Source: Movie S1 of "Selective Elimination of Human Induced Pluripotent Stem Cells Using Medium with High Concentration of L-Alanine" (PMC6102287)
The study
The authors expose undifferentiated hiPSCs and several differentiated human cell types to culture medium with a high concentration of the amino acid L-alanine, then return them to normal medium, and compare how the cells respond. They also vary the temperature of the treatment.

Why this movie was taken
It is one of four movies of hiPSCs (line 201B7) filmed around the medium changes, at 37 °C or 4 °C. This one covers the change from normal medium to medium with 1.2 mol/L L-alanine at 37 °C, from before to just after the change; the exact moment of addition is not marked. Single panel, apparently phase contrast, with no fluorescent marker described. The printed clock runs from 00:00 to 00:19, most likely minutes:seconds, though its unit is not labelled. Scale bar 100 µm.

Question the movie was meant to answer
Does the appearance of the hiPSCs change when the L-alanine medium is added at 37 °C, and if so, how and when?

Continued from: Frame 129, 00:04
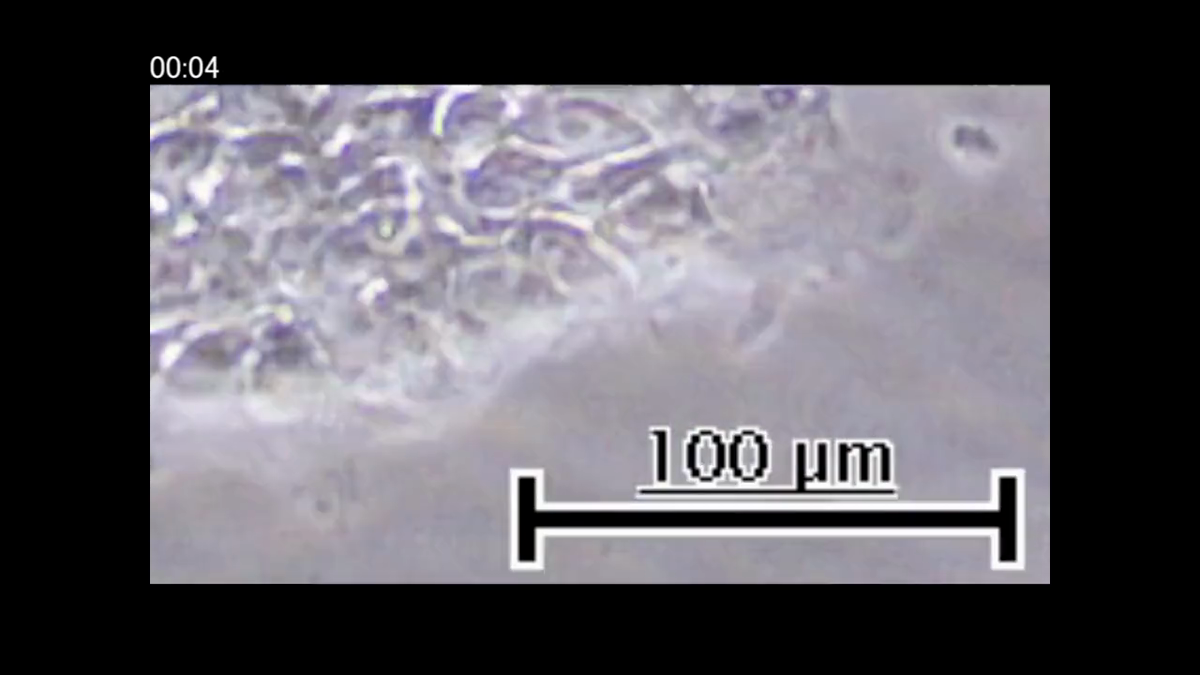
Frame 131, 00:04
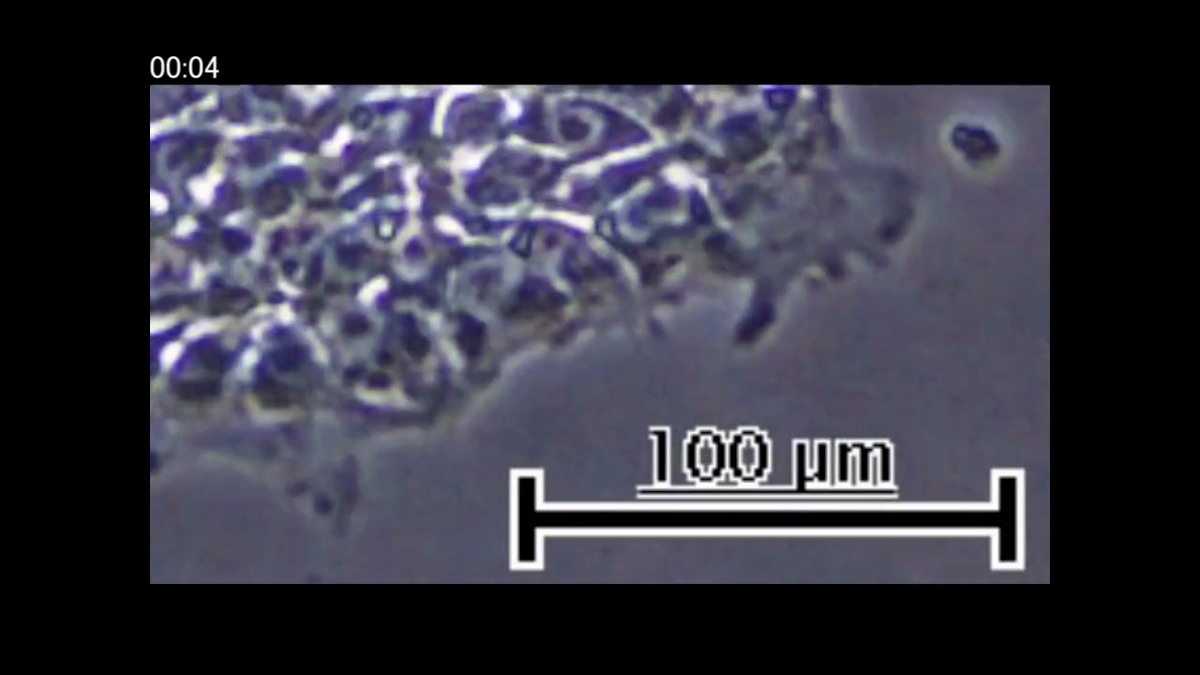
The colony's cells come out of the third fade without clear shrinkage of their outlines, so any osmotic response in them is still at its start. The two domed cells regain their dark lower halves between rims that have kept their spacing, which supports the last note's reading that those halves were washed out rather than drawn in.

The border cells' thin lamellae reappear spread on the substrate, and the short marginal protrusion turns dark again in place, so matrix attachment has survived. Curved junctions between interior cells are continuous, with no new gaps.

Bare substrate darkens to its resting level along with the cells, again pointing to the liquid surface. The small body outside the colony is still dark and irregular, so its change has outlasted every fade and is real rather than a passing optical effect. Fine detail within the adherent cells also differs slightly from the resting colony, which could be early water loss or optics that have not quite returned to their former alignment. Strong halos do not argue against exposure, because concentrating cytoplasm could offset denser medium.

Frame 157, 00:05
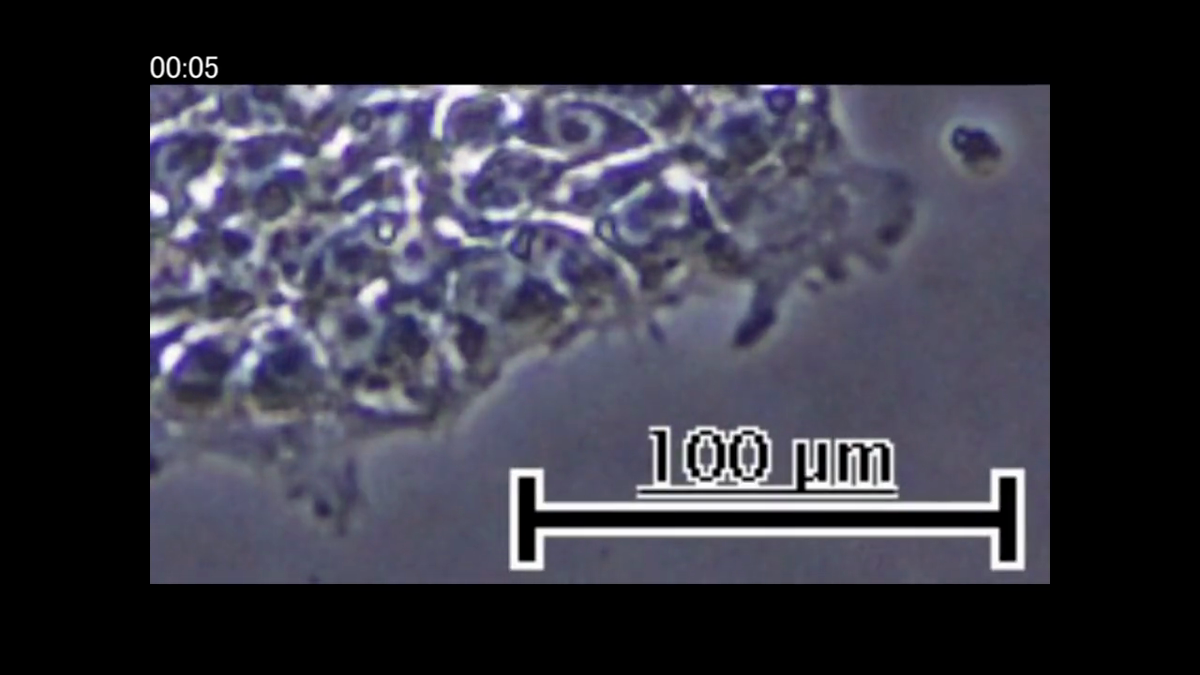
The cells are probably beginning to lose water, which makes this the first visible sign in the adherent colony that concentrated L-alanine has reached it. The border lamella, nearly smooth at rest, becomes steadily grainier, with fine bright specks appearing between darker lines. Its fine-scale contrast rises by about an eighth while the bare substrate keeps its brightness. Interior cells drift away from their resting pattern over the same period, so margin and interior appear to respond together.

Water loss would concentrate the thin cytoplasm and draw the membrane over organelles or into small folds, giving such graininess before a cell outline moves. Optics still settling after the fades could add some crispness, but a change that builds steadily in one direction, in lamella and interior alike, is more than the resting colony ever showed.

The two domed cells keep their width, although the rim above one of them becomes slightly notched. The curved junctions stay continuous, no gaps open between neighbours, and the lamella's edge and the short protrusion hold their places. Integrin contacts are therefore probably resisting the first loss of volume.

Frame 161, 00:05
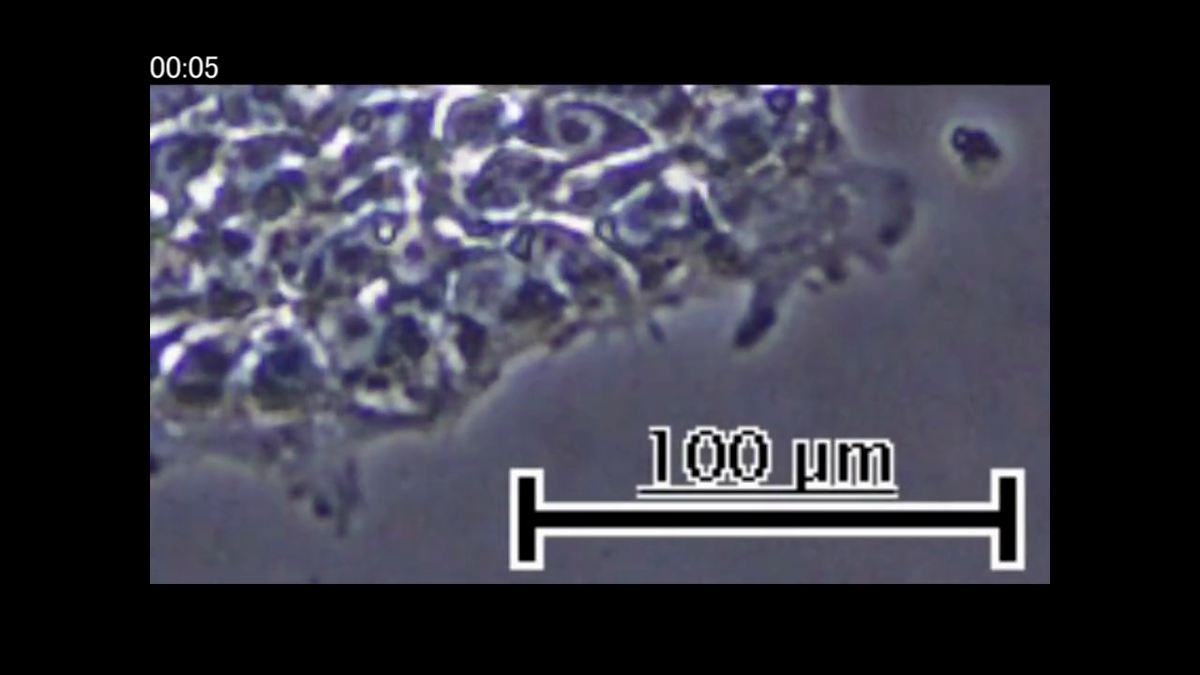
The colony's cells continue their early response to what is probably hyperosmotic L-alanine, and one more brief fade does not interrupt it. For a moment cells and bare substrate brighten together and then return, so the liquid surface is probably still moving above them and the medium change is not quite over.

When the view clears, the border lamella is a little grainier than before the fade, with more distinct bright specks, while the substrate has come back to exactly its former brightness. Over so short an interval the step is small, but it continues the direction of the last note in lamella and interior cells alike, as gradual loss of cell water would.

Outlines have not yet changed noticeably. The two domed cells have the same width and rim spacing, the curved junctions between interior cells are unbroken, and the lamella's edge and short protrusion end where they began. Cell-cell and matrix contacts are thus probably intact, and the cells are more likely losing height or concentrating their cytoplasm than drawing in sideways.

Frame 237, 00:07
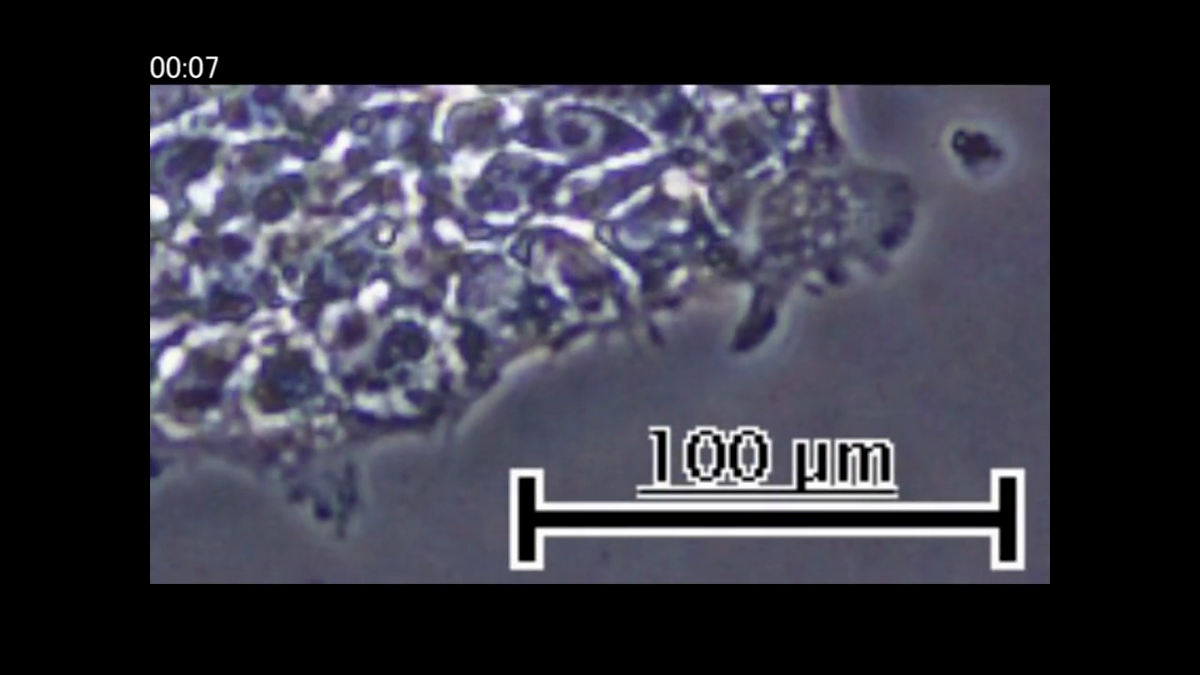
The cells are now losing water plainly, as expected if concentrated L-alanine surrounds them. The broad border lamella becomes studded with bright, bead-like spots, its fine contrast rising by about half, while its outer edge stays in place. The short protrusion beside it grows slimmer and more curved. Among the cells behind the margin, dark rounded bodies become more sharply set off from paler surroundings, and the domed cells look more granular, with smaller dark areas. In the cell beside them a pale crescent appears against one dark rounded body and brightens.

Water loss would thin the cytoplasm and pull the membrane down over organelles or into folds, which could produce the beads. Vacuoles are another possibility. Integrin contacts apparently hold the border out, so cells may be losing height more than area. Junctions remain continuous.

The beading builds gradually and without substrate brightening, which rules out another fade and strengthens the earlier reading of the graininess as the start of shrinkage. Strong halos persist throughout, so they are no evidence against L-alanine's arrival. Shrinking makes the cytoplasm optically denser and can outweigh a denser medium.

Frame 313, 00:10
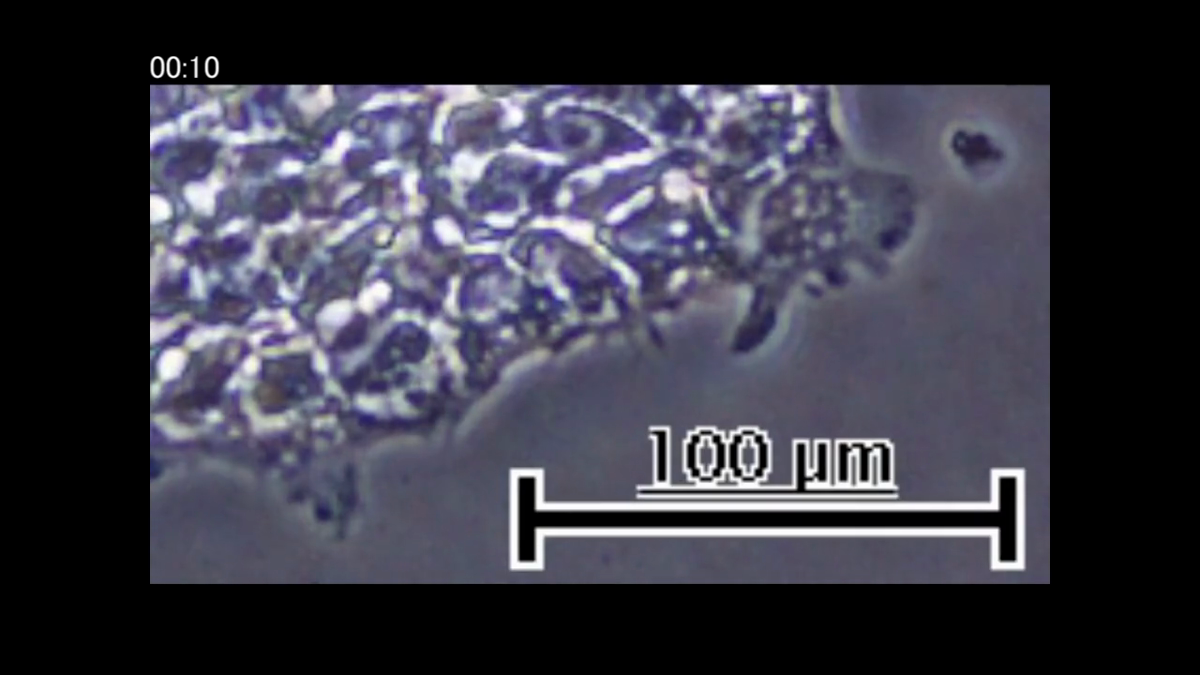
The colony's cells are very probably still shrinking osmotically, and their bodies now appear to change shape while the margin stays anchored. Of the two domed cells, one draws into a smaller, squarer dark body and the other into a slanted, elongated one. In the cell beside them, a bright, rounded area steadily enlarges as the neighbouring dark body narrows into a wedge. It could be fluid filling space left by a retracting cell, a swelling vacuole or bleb, or a refractile cell surface; phase contrast cannot say which.

The beads on the border lamella persist and become more distinct, while its smooth tip, outer edge and nearby protrusion stay put. The gradual course and steady substrate brightness make another optical fade unlikely, so this strengthens the case for L-alanine's arrival. Cell bodies are now reshaping sideways too, so the last note's idea of mainly losing height was incomplete. Integrin contacts probably still hold, and no general recovery is visible.

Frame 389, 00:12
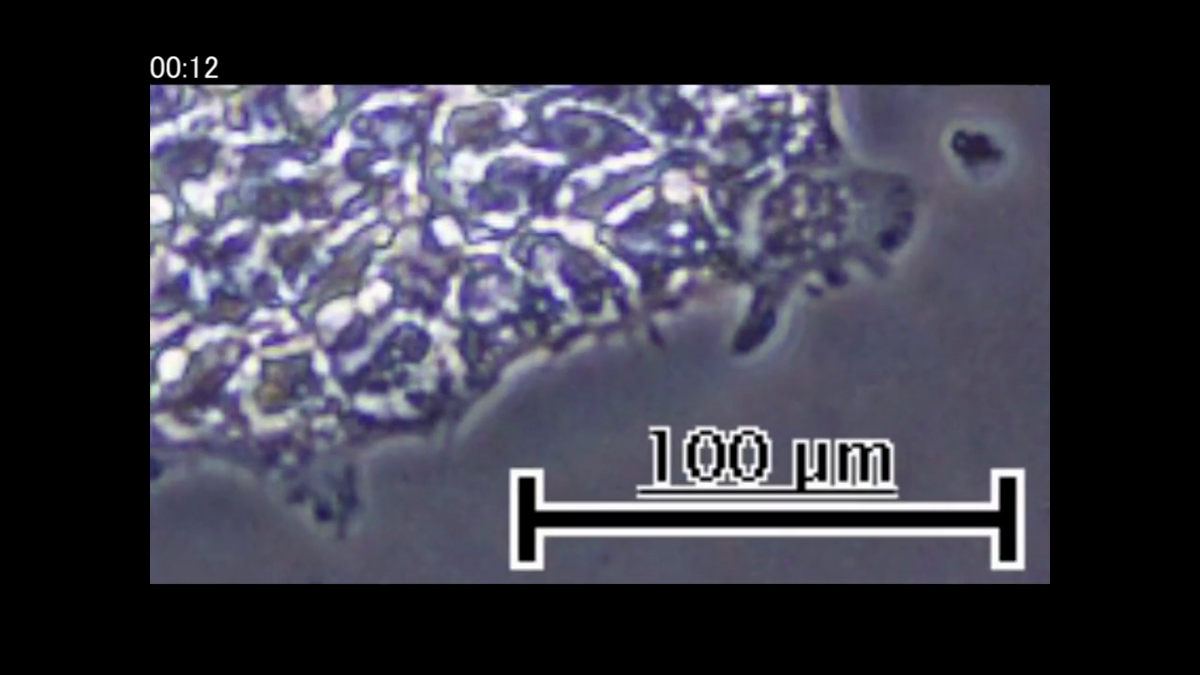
The cells are still responding to the L-alanine load, but margin and interior now differ. At the border the change is nearly over, because the beads on the lamella stop gaining contrast and the cell bodies keep roughly the shapes they had taken. In the interior the cells continue to pale and become more finely mottled, at least as fast as before, while the bare substrate keeps its brightness. Bright strips and rounded areas between the dark bodies take up more of the colony.

Several rounded, nucleus-like bodies gradually blend into their surroundings, including the ringed one in the large cell behind the margin. As water leaves, cytoplasm may become nearly as optically dense as these bodies. In HeLa cells under milder hyperosmotic load the nucleolus responds less than the cytoplasm and nucleoplasm (PMC6679011), which would narrow the difference in this way. Denser medium or a small focus change could also mute them.

The bright rounded area beside the dark wedge grows only a little, which weakens the idea of a steadily swelling vacuole or bleb. The lamella's smooth tip and the nearby protrusion hold their places, so matrix contacts probably still resist the shrinkage. No cell visibly regains its earlier volume.

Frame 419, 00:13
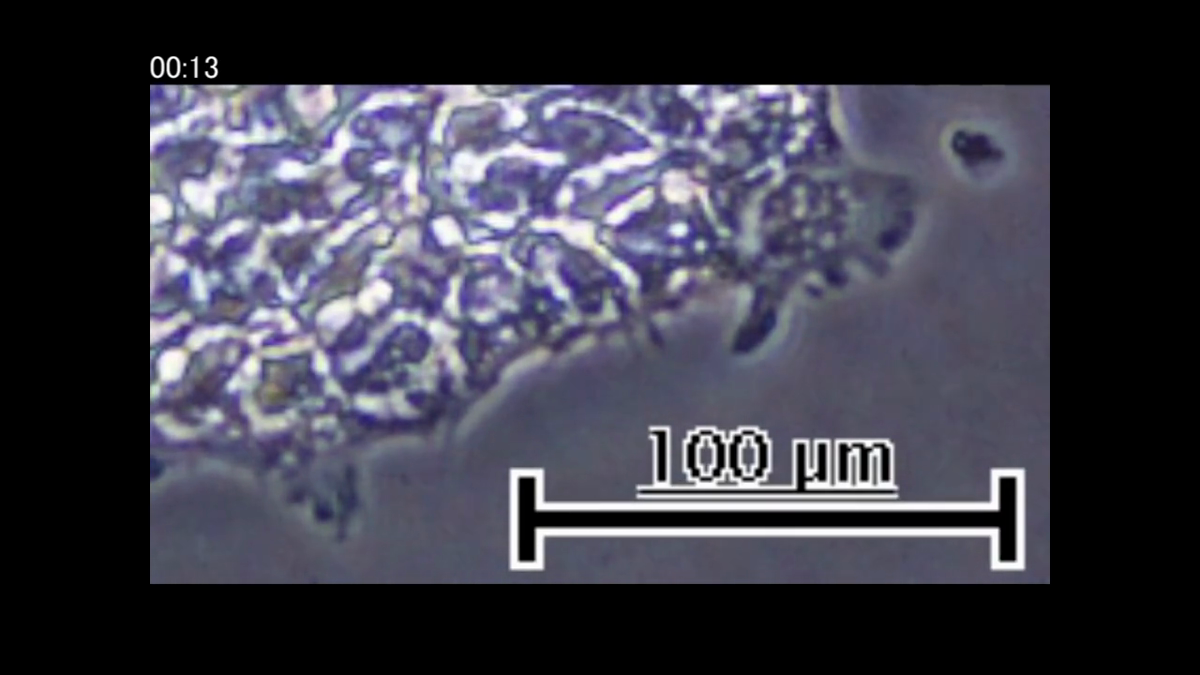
The colony's cells have almost stopped changing shape, which fits cell volume approaching a new osmotic balance, but their optical state is still shifting inside the colony. Near the margin, the bright rounded area and the dark wedge beside it keep their size, and cell bodies stay compact and mottled, with no further narrowing or regaining of volume. Deeper in, cells go on paling slightly and the bright strips between them gain a little ground, while the bare substrate stays the same. The response is therefore closer to completion at the border than in the interior.

The bead-like spots on the border lamella look marginally duller while staying in place, a change within ordinary flicker. It is unlikely to mark recovery, because the sheet does not smooth out and the cell bodies do not refill.

The lamella's tip and the nearby protrusion hold their positions, so matrix contacts probably still bear the load. If the clock reads minutes:seconds, only about a second has passed, too short to judge whether alanine uptake will restore volume.

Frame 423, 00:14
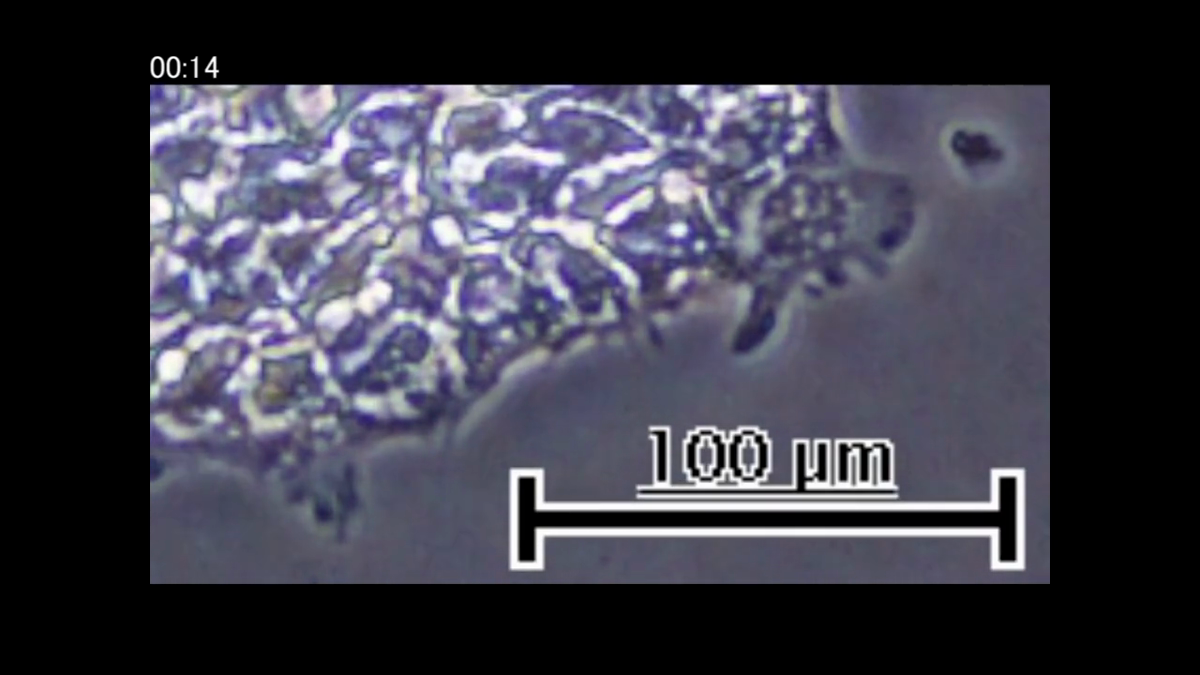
The colony's cells stay in their shrunken state, with no change that can be made out over this very short interval. The compact, mottled cell bodies, the dark wedge and the bright rounded area beside it all keep their size. The bead-like spots on the border lamella stay in place and do not clearly dull further, so the slight dulling in the last note was probably flicker or a small optical shift. The lamella's tip and the protrusion also hold, so matrix contacts probably still carry the load.

So brief a pause cannot show that osmotic balance has been reached, and the interior cells were still paling slowly just before it. No cell refills either. In other mammalian cells, regaining volume by ion import through NKCC1 and Na⁺/H⁺ exchange, or by amino acid uptake, typically takes minutes or longer. If the clock reads minutes:seconds, the absence of refilling here is therefore expected, and it says nothing yet about whether L-alanine is entering.

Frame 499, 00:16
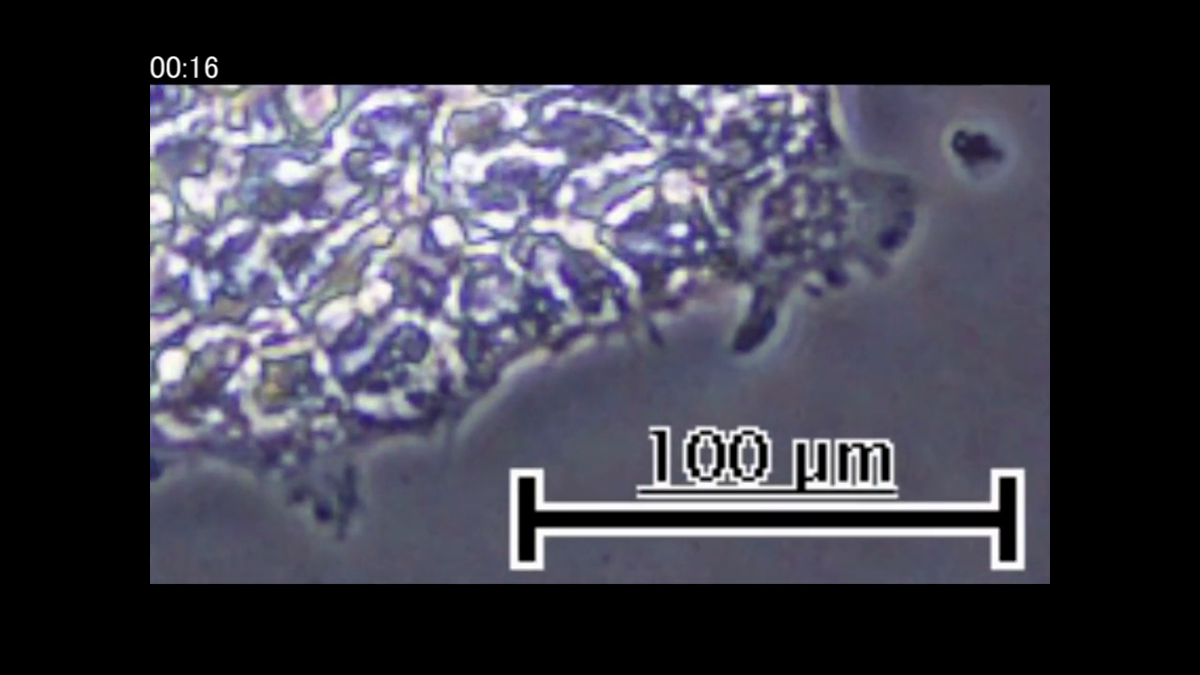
The colony's border cells hold their shrunken state, while cells deeper in the colony go on changing, so the response has not reached a plateau everywhere. Deep in the colony, the pale strips and bright rounded areas spread until they cover nearly a third of the region, up from about a quarter, and sharp, winding dark contours stand out around them. The remaining dark bodies fade. The bare substrate keeps its brightness, so this is not an illumination change.

The spreading strips may be fluid-filled clefts opening as neighbours shrink apart, or thickened cell edges so optically dense that their phase contrast reverses. Either would fit continuing slow water loss in packed cells. Denser medium still mixing in between them could contribute. No cell separates from its neighbours outright, so junctions are probably still holding in part.

At the border, the beads on the lamella stay within normal flicker, the domed cells barely change, and the lamella's tip and the protrusion hold, consistent with intact matrix contacts. Nothing smooths out or darkens back toward the resting state, so any L-alanine uptake so far has not brought back enough water to see.

